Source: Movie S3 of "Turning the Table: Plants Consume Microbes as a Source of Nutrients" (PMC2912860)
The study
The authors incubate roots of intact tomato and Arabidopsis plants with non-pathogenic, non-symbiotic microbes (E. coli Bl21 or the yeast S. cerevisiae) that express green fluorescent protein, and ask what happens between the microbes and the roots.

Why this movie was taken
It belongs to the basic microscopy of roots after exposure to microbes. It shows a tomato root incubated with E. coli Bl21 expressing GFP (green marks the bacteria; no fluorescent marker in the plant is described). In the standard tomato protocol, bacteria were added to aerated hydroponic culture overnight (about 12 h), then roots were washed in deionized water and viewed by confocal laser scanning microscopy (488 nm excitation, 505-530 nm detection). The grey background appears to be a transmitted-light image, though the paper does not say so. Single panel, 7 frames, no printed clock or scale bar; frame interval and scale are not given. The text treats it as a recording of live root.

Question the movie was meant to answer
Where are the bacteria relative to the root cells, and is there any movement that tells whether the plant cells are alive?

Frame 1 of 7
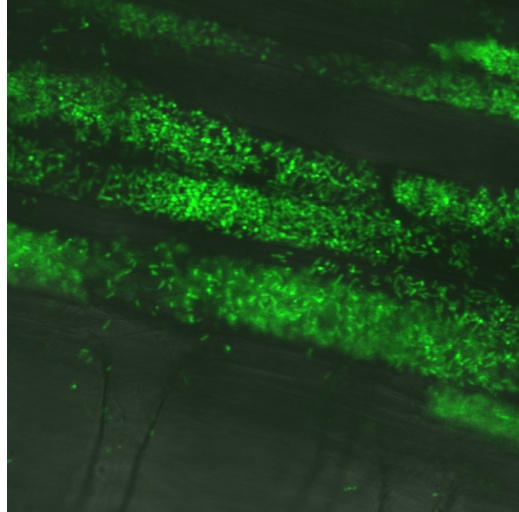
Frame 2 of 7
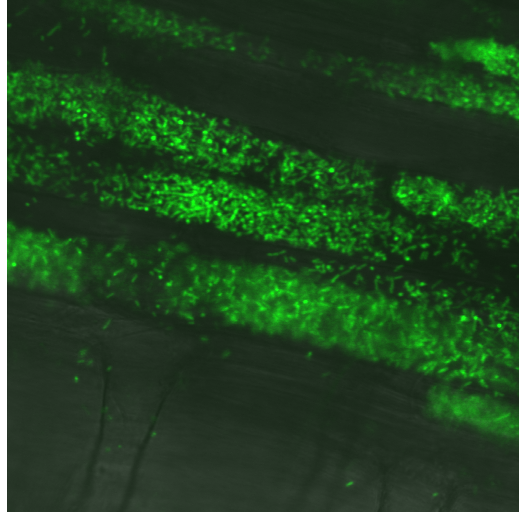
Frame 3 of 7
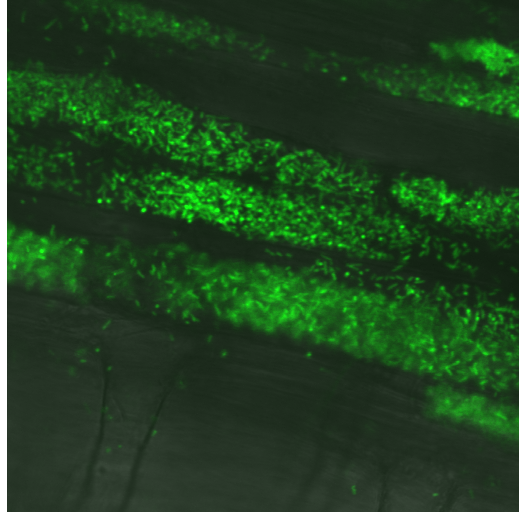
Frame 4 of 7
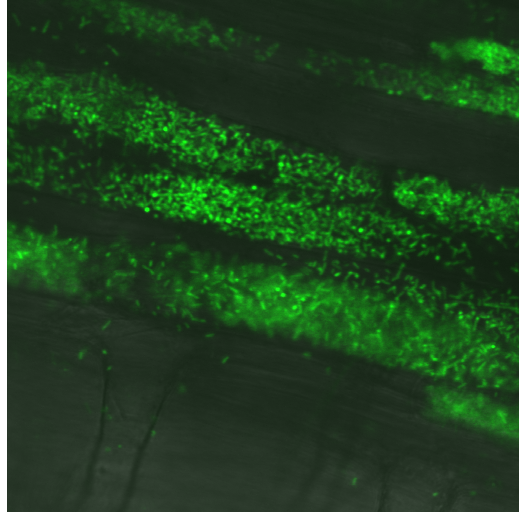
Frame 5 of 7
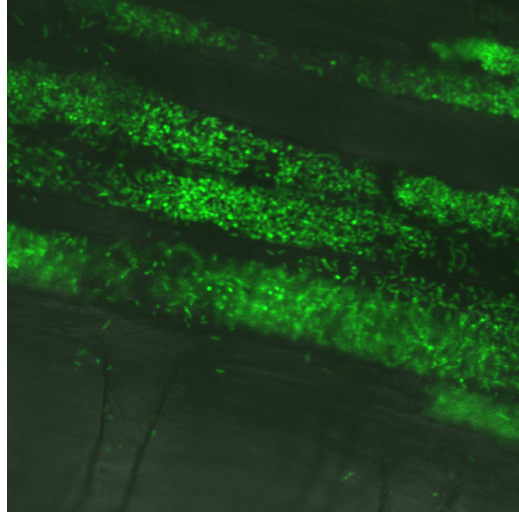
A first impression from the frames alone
Near all-or-none bacterial loading of adjacent cell-shaped strips. Seen: strips of similar width are either packed with GFP rods or nearly empty, and the pattern holds in all frames although rods inside the bands keep mixing. A root bathed in one suspension would be expected to be coated more evenly. Inference: bacteria may have entered only a few spaces, through damage or a locally softened wall, and then multiplied there from few founders. Alternatively, a subset of cells is dead or more permissive, or the empty strip lies at another depth. The frames do not show which.

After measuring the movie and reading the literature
Bacteria crowd some root cells, miss neighbours
In a tomato root soaked in fluorescent E. coli, some cell-shaped compartments are crammed with bacteria, others are partly filled and a few are empty in the imaged plane, a patchiness the authors already show and attribute to control at the level of single cells.

The tests that would settle the cause could not be run: there is no z-stack, viability dye, two-colour mix or microbe-free movie. What follows is about where bacteria are, not why.

A tomato root was left overnight in a dense suspension of fluorescent E. coli. The first reader saw cell-shaped strips that were either packed or nearly empty. The contrast is real, but "near all-or-none" is too strong. Of 19 hand-drawn regions in this one field, 9 are at least half filled, 6 are partly filled and 4 are empty. The wide strip is empty in all seven frames: no bright pixels, no haze, and no spots except at its very edge. The same spot detector recovers 52 of 60 faint synthetic rods and all brighter ones, so this absence counts. Frames are aligned and not repeated. The strip's edge stays within a few pixels while rods in the bands rearrange without measurable net flow, and several band edges sit on wall-like lines. One boundary is graded rather than sharp.

Focus cannot explain the pattern in general, because cross-sections show packed outer cells beside empty ones. For this particular strip, a layer several micrometres away remains possible. Loaded beside unloaded compartments recur in three of four other movies, only one of them with the same plant and microbe.

The best description is that individual outer compartments differ in how far bacteria gain access and accumulate, and that walls largely hold them there. Whether packed cells were alive and taking bacteria up, or dead and leaky, is untested; I hold these about even. The expectation of an even coat assumes surface attachment, whereas most signal here is in cell-shaped compartments.

The few-founder idea is also untested. Packed cells hold roughly 100 times the bath density on an order-of-magnitude estimate, which leaves room for growth. But by the same conversion a cell-sized volume of bath already holds tens of bacteria, and Arabidopsis hairs with a stated 4 h exposure hold too many to come from one. That evidence is from another plant.

The source paper already contains the finding. Fig 1D is this field, Fig 1A shows scattered solid blocks, SEM shows a crammed cell beside an empty one, and the discussion cites "the patchiness of microbial uptake" as evidence of cellular-level control. What remains is a small count with intermediates and an untested mechanism. Low interest.

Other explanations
1) Packed compartments are largely dead or leaky cells that filled up, versus live cells taking bacteria up: about 50:50, untested. No viability dye; patch tracking found no net flow, which neither proves death nor supports streaming.
2) One or few founders then local growth: about 10%, untested. For: the accumulation estimate; partial regions could be later or slower colonies. Against, indirectly: by the same conversion the bath holds about 30 bacteria per cell-sized volume, and Arabidopsis hairs in S1/S2, stated 4 h exposure, hold dozens of E. coli or about 20 yeast, too many from one at room temperature (established knowledge). Different plant and protocol.
3) The empty strip lies at another depth: about 10% as the general cause, about 25% for this strip. Against: no haze, no dim rods with a working control, patchy cross-sections. For: the bands are visibly at unequal focus, and a layer several um away would be rejected by the confocal pinhole.
4) Surface film or intercellular spaces: about 15%. Fig 2C shows bacteria in apoplast; cross walls and square ends argue against for the main bands.
5) Artefact: under 2%.

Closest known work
PMC2912860 (source, opened): nearest; same field, same patchiness, interpreted as cellular-level control. Left as new: only a small count in one field (9/6/4 of 19 regions) showing intermediates, and an untested founder idea.
PMC6164190 (one 12,000-character stretch read): bacteria enter root tip meristem cells and can replicate inside root cells; the part read does not treat packed beside empty neighbours.
PMC9375544 (passages read): GFP E. coli on tomato and Bermuda grass; surface and intercellular patches, little signal in most epidermal cells.
PMC4038436 (abstract only): intracellular bacteria in banana.
PMC3115117: not available.

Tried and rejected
Strict all-or-none loading: rejected by 6 partial of 19 regions. Drift, splice or repeated frames. Dim hidden rods in the strip, with positive control. Coherent flow in bands, with synthetic-shift control. Filling during the movie: occupancy flat or falling with bleaching. Literature searches for per-cell loading, dead-cell filling or founder growth found no closer paper.

